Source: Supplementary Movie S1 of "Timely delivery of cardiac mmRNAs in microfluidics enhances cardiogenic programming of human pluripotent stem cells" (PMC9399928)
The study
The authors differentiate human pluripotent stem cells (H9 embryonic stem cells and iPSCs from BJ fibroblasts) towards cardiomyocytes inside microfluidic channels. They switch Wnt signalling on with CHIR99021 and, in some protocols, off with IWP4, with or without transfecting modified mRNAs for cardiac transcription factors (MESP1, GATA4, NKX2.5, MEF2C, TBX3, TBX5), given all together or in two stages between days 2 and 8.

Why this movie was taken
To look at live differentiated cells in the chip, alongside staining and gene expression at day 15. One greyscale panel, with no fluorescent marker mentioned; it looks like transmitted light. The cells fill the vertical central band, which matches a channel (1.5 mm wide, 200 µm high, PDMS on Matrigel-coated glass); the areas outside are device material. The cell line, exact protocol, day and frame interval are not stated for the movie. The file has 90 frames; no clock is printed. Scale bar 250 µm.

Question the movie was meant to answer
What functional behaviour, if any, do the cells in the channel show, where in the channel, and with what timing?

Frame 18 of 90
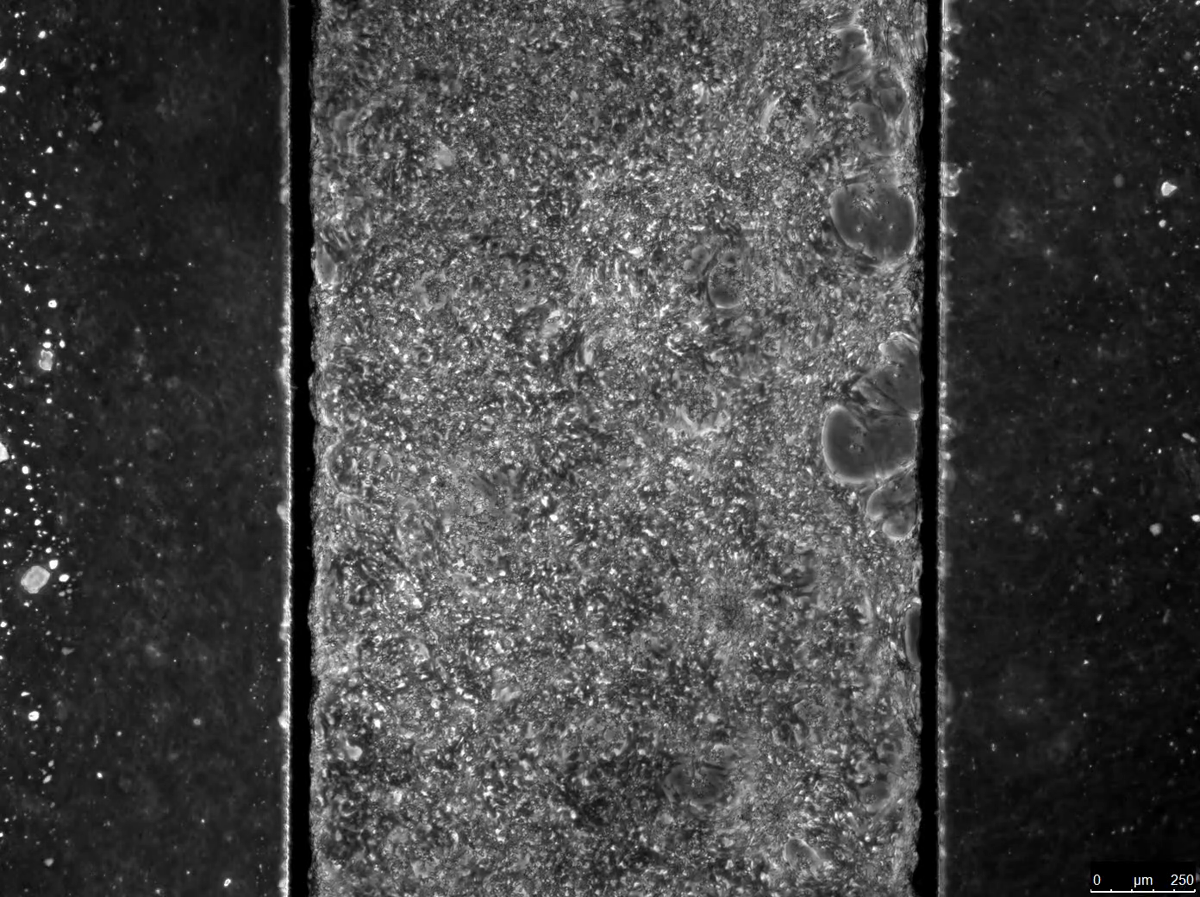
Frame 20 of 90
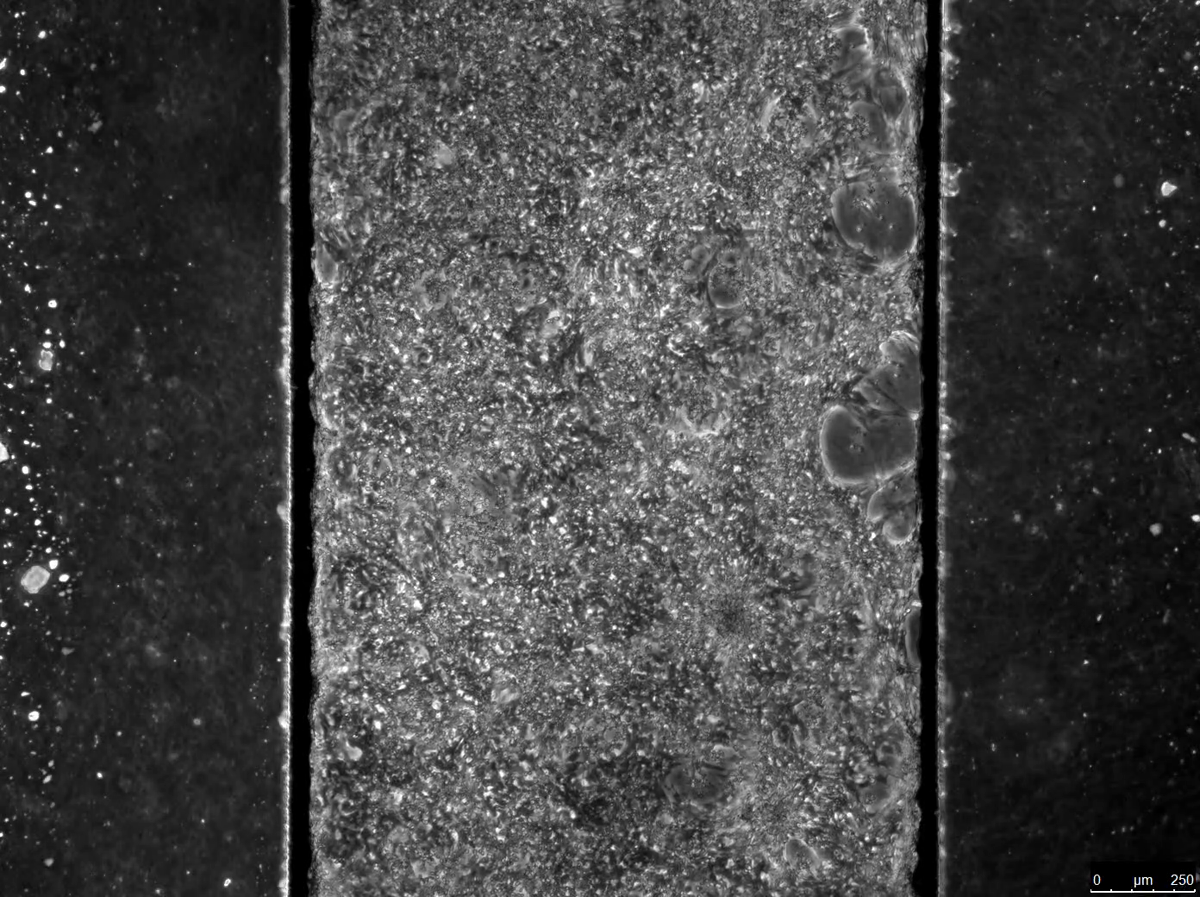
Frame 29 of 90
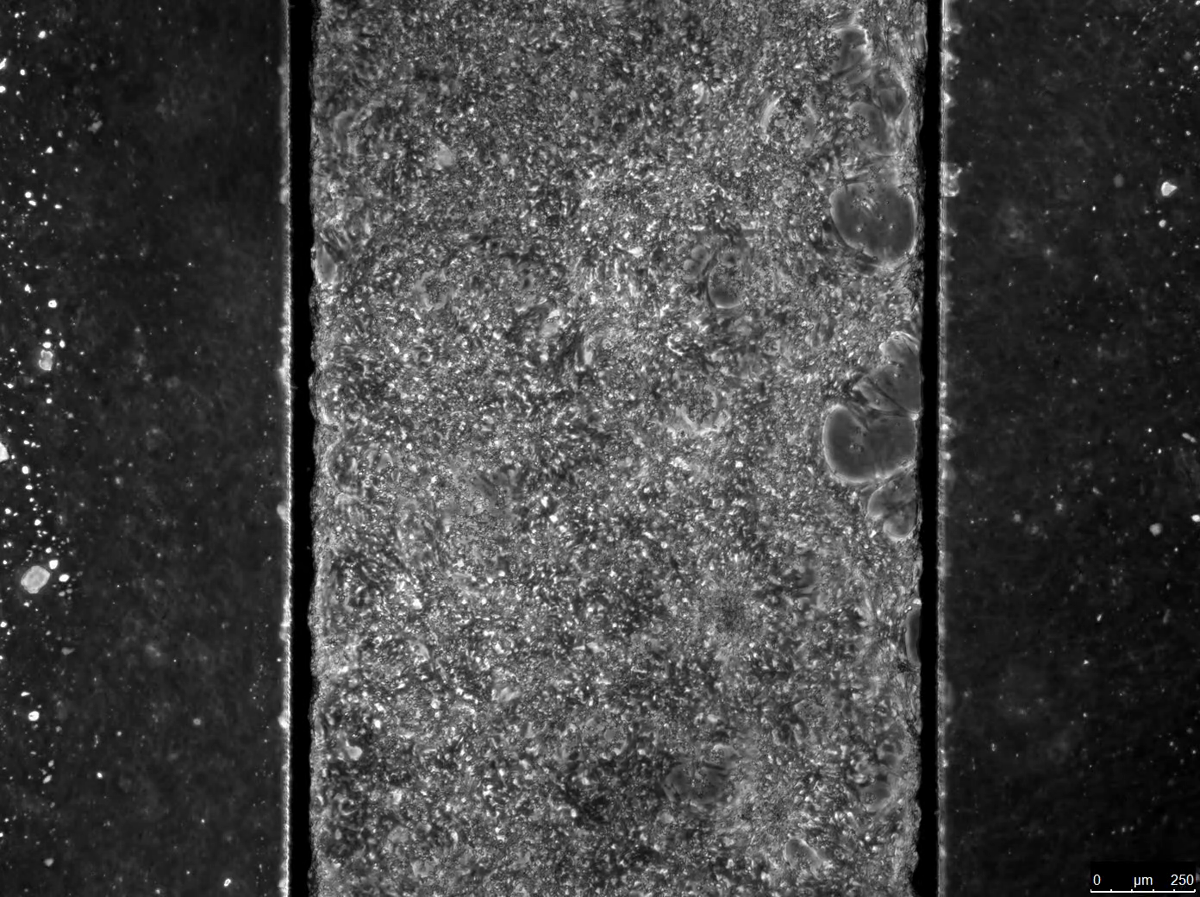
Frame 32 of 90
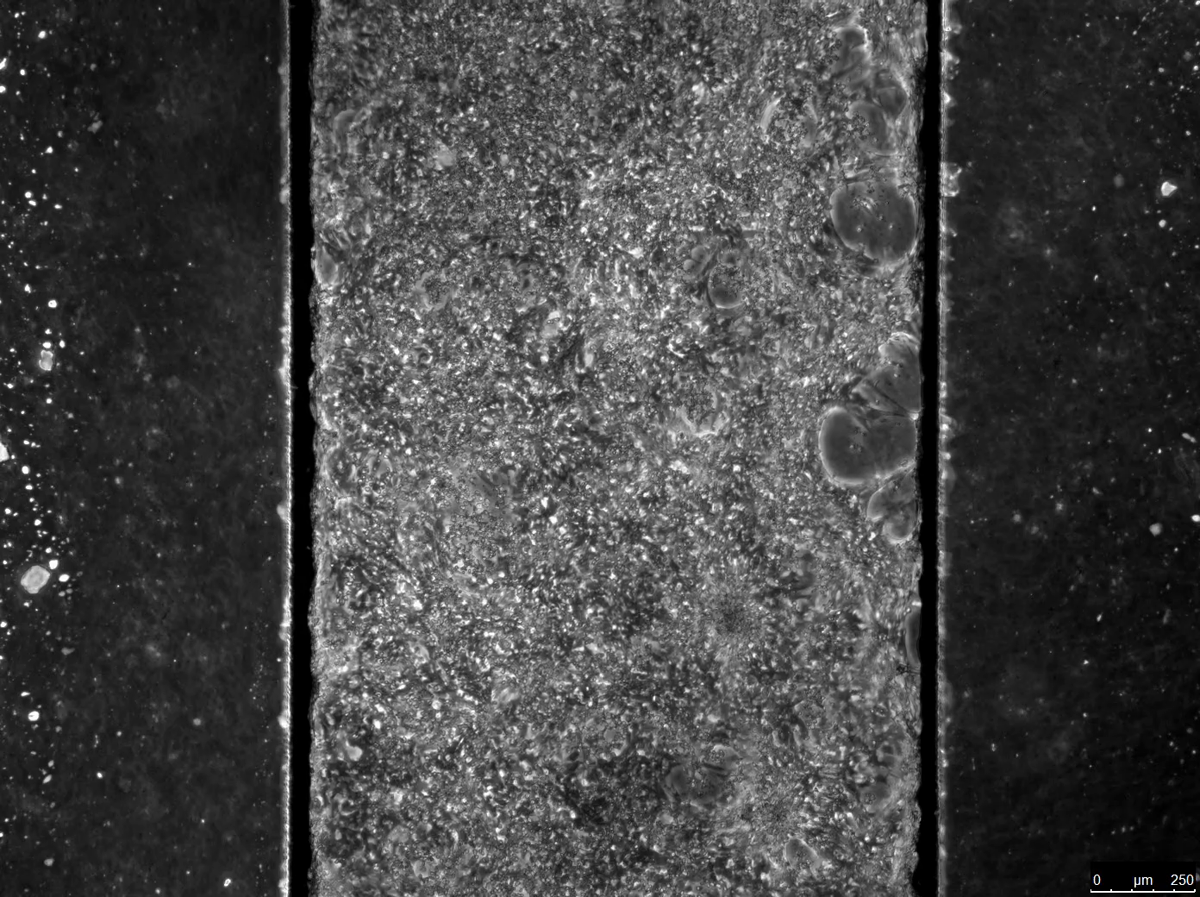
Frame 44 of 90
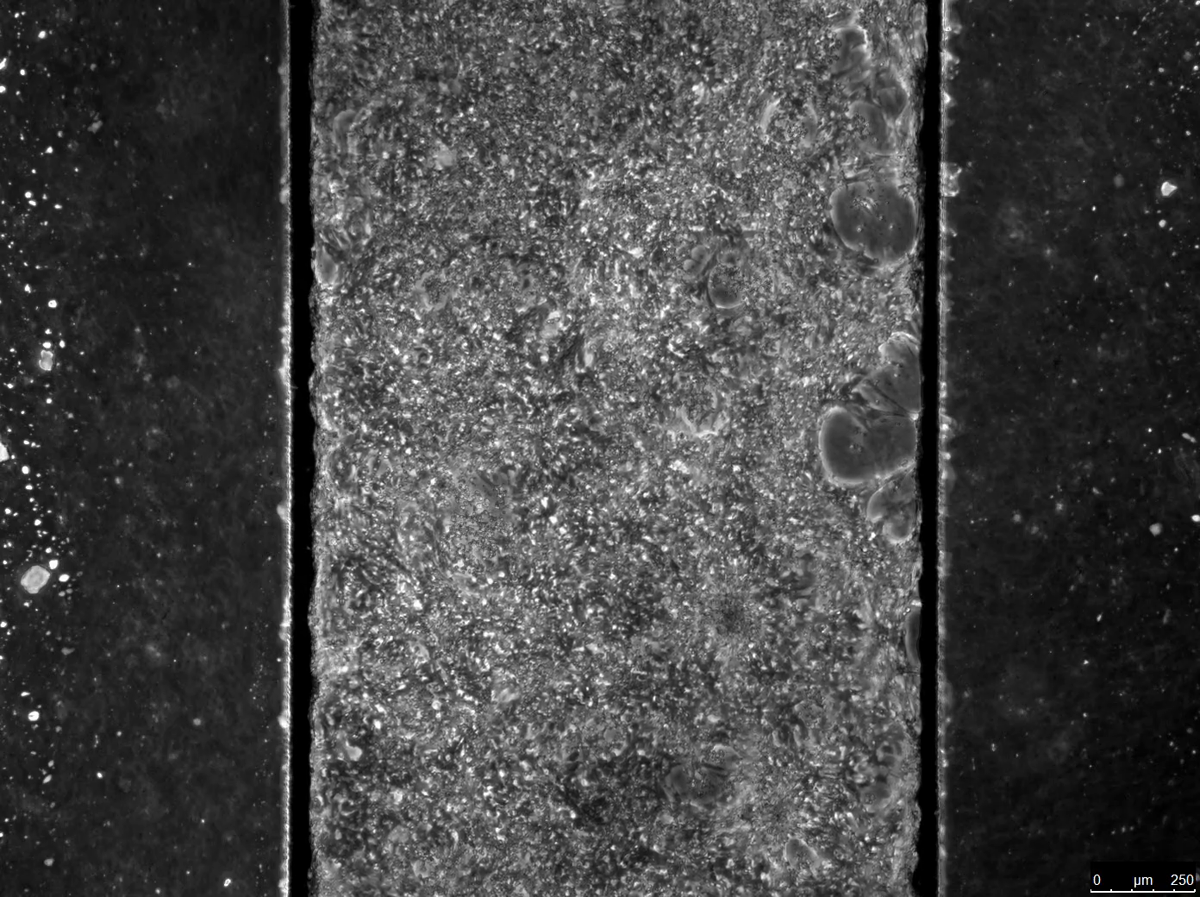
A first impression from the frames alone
The beat travels slowly enough to be followed cell group by cell group: only about 7 mm of tissue per cycle. Seen: fronts cross the field in about 3-5 frames, mostly about 600 µm per frame, and recur about every 12 frames. The distance covered per cycle, about 7 mm, does not depend on the unknown frame interval. Established: well-coupled cardiomyocyte sheets usually conduct fast enough that a 2 mm field contracts almost together at ordinary beating rates. Inference: weak gap-junction coupling, low sodium current with calcium-driven upstrokes, non-muscle cells between myocytes, or a slow intercellular calcium wave. A calcium wave or stretch-assisted relay would differ in kind from ordinary action-potential spread.

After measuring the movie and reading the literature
Heart-cell beat sweeps slowly along the channel
In this one channel every beat of the lab-grown heart cells sweeps from bottom to top as a slow wave that would cover roughly 7 mm before the next beat, which is at or below the slow end of what is already reported for young stem-cell heart layers.

The cells in this channel do not contract all at once. In 8 of 8 beats, movement begins at the bottom of the picture and sweeps to the top, with left and right sides starting within a tenth of a frame. What I measured is displacement. A direct test on local strain came out weak, and electrical activity was not recorded, so the cause of the wave is untested.

In beats 3 to 8 the front advanced on average 575-617 µm per frame by onset and 506-612 by motion energy. Beats recur about every 11.8 frames, giving roughly 6-7 mm per cycle. Artificial beats made from the same tissue returned the right answer, with and without a delay. The average hides a difference: in 6 of 6 of these beats the lower half was slower than the upper half. The upper half may conduct faster or may be pulled early by its neighbours. These fits also drop late blocks, mostly in poorly moving patches; keeping them raises the delay to at most 2.06 frames per mm. Beat 1 lies in unreliable opening frames and beat 2 is slower, about 390 µm per frame.

If frames are evenly spaced, distance per cycle needs no clock. Speed does: it is about 0.7 cm/s times the unknown beat rate in Hz. Young human stem-cell sheets conduct at 1.2 to 3.1 cm/s, and embryonic stem-cell sheets at 3.5 cm/s on day 18. At 2.5 beats per second this channel falls in that range; at one per second it falls below it. Mouse pacemaker layers cover even less, about 4 mm per cycle by my arithmetic.

The first reader was right that this is slower than well-coupled tissue. The proposed change of mechanism is not needed. A diffusing calcium wave would be far too slow, given calcium transients of one to two seconds in the paper. Stretch-assisted spread, or a mechanical wave trailing a faster electrical one, is not excluded. Weak coupling, low sodium current and non-muscle cells remain untested alternatives within ordinary conduction.

The paper cites the movie only for contraction. None of its five figures or its supplement shows spatial timing. There is no second movie. I judge this a real, unreported but ordinary example of slow conduction in one immature channel; the nearest paper is PMC9583221. Original frame times would settle the speed.

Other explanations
1. Fast electrical spread with a delayed mechanical wave: about 7%. Contraction order can differ from electrical order in hiPSC-CM sheets, but there contraction started at multiple sites; here one ordered sweep repeats in 8 of 8 beats. Untested.
2. Stretch-assisted relay: about 5%. Traces are double-peaked, consistent with neighbours pulling; nothing shows that pulling triggers beats. Untested.
3. Slow intercellular calcium wave: about 3%. Such waves move at tens to about 100 µm/s (established knowledge, not looked up), so 7 mm would need over a minute per cycle, while motion fills about half a cycle and the paper's transients last 1-2 s.
4. Passive drag from one beating region: about 2% for the whole field. Displacement by band, top to bottom, is 6.5, 3.6, 3.0, 6.3, 6.0, 4.5, 4.5 µm, no steady fall; early drag in the upper half remains possible.
5. Frame or scan artefact: about 3% as a full explanation. A scan explains at most 1 of 3.5-4 frames; beats 1-2 may have uneven frames.

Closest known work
Nearest: PMC9583221 (opened), spontaneous hPSC-CM monolayers at 1.16-3.09 cm/s 7 days after seeding. Same: slow conduction in young human sheets. Differs: optical mapping of defined subtypes. Left as new: only that a slow beat wave is visible in this chip's movie.
PMC10915086 (opened): mouse pacemaker layers, about 0.032 m/s at 450-550 bpm, about 4 mm per cycle by my arithmetic; even shorter than here.
PMC5339708 (opened): hESC-CM about 35 mm/s at day 18, 120 mm/s at day 28, below 1 Hz; several times farther per cycle, which counts against calling 7 mm typical.
PMC4585316 (opened): mouse stem-cell strands 5.5 cm/s.
PMC7844414 (opened): control iPSC sheets 9-11 cm/s, faster.
PMC7511828 (opened): bright-field motion with field potentials; mechanical and electrical order can differ.
PMC5059139 (opened): calcium waves in early mouse heart and ESC-derived cells; no comparable speed in passages read.
PMC10487143 (opened): review, no useful speed.

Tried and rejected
Divergence phase as proof of local activation: too weak. Uniform speed: rejected, lower half slower in 6 of 6 beats. Interpolated or duplicated frames: no identical tissue pair, interpolation ratio near 1 during beats. 75% onset: spoiled by double-peaked traces, R2 0.51-0.59 in four beats. Relaxation slope: steeper, unreliable for the same reason. Beat 2 as a premature beat: not claimed, since beat 1 timing is suspect. Literature on contraction waves in microfluidic channels: no closer match.

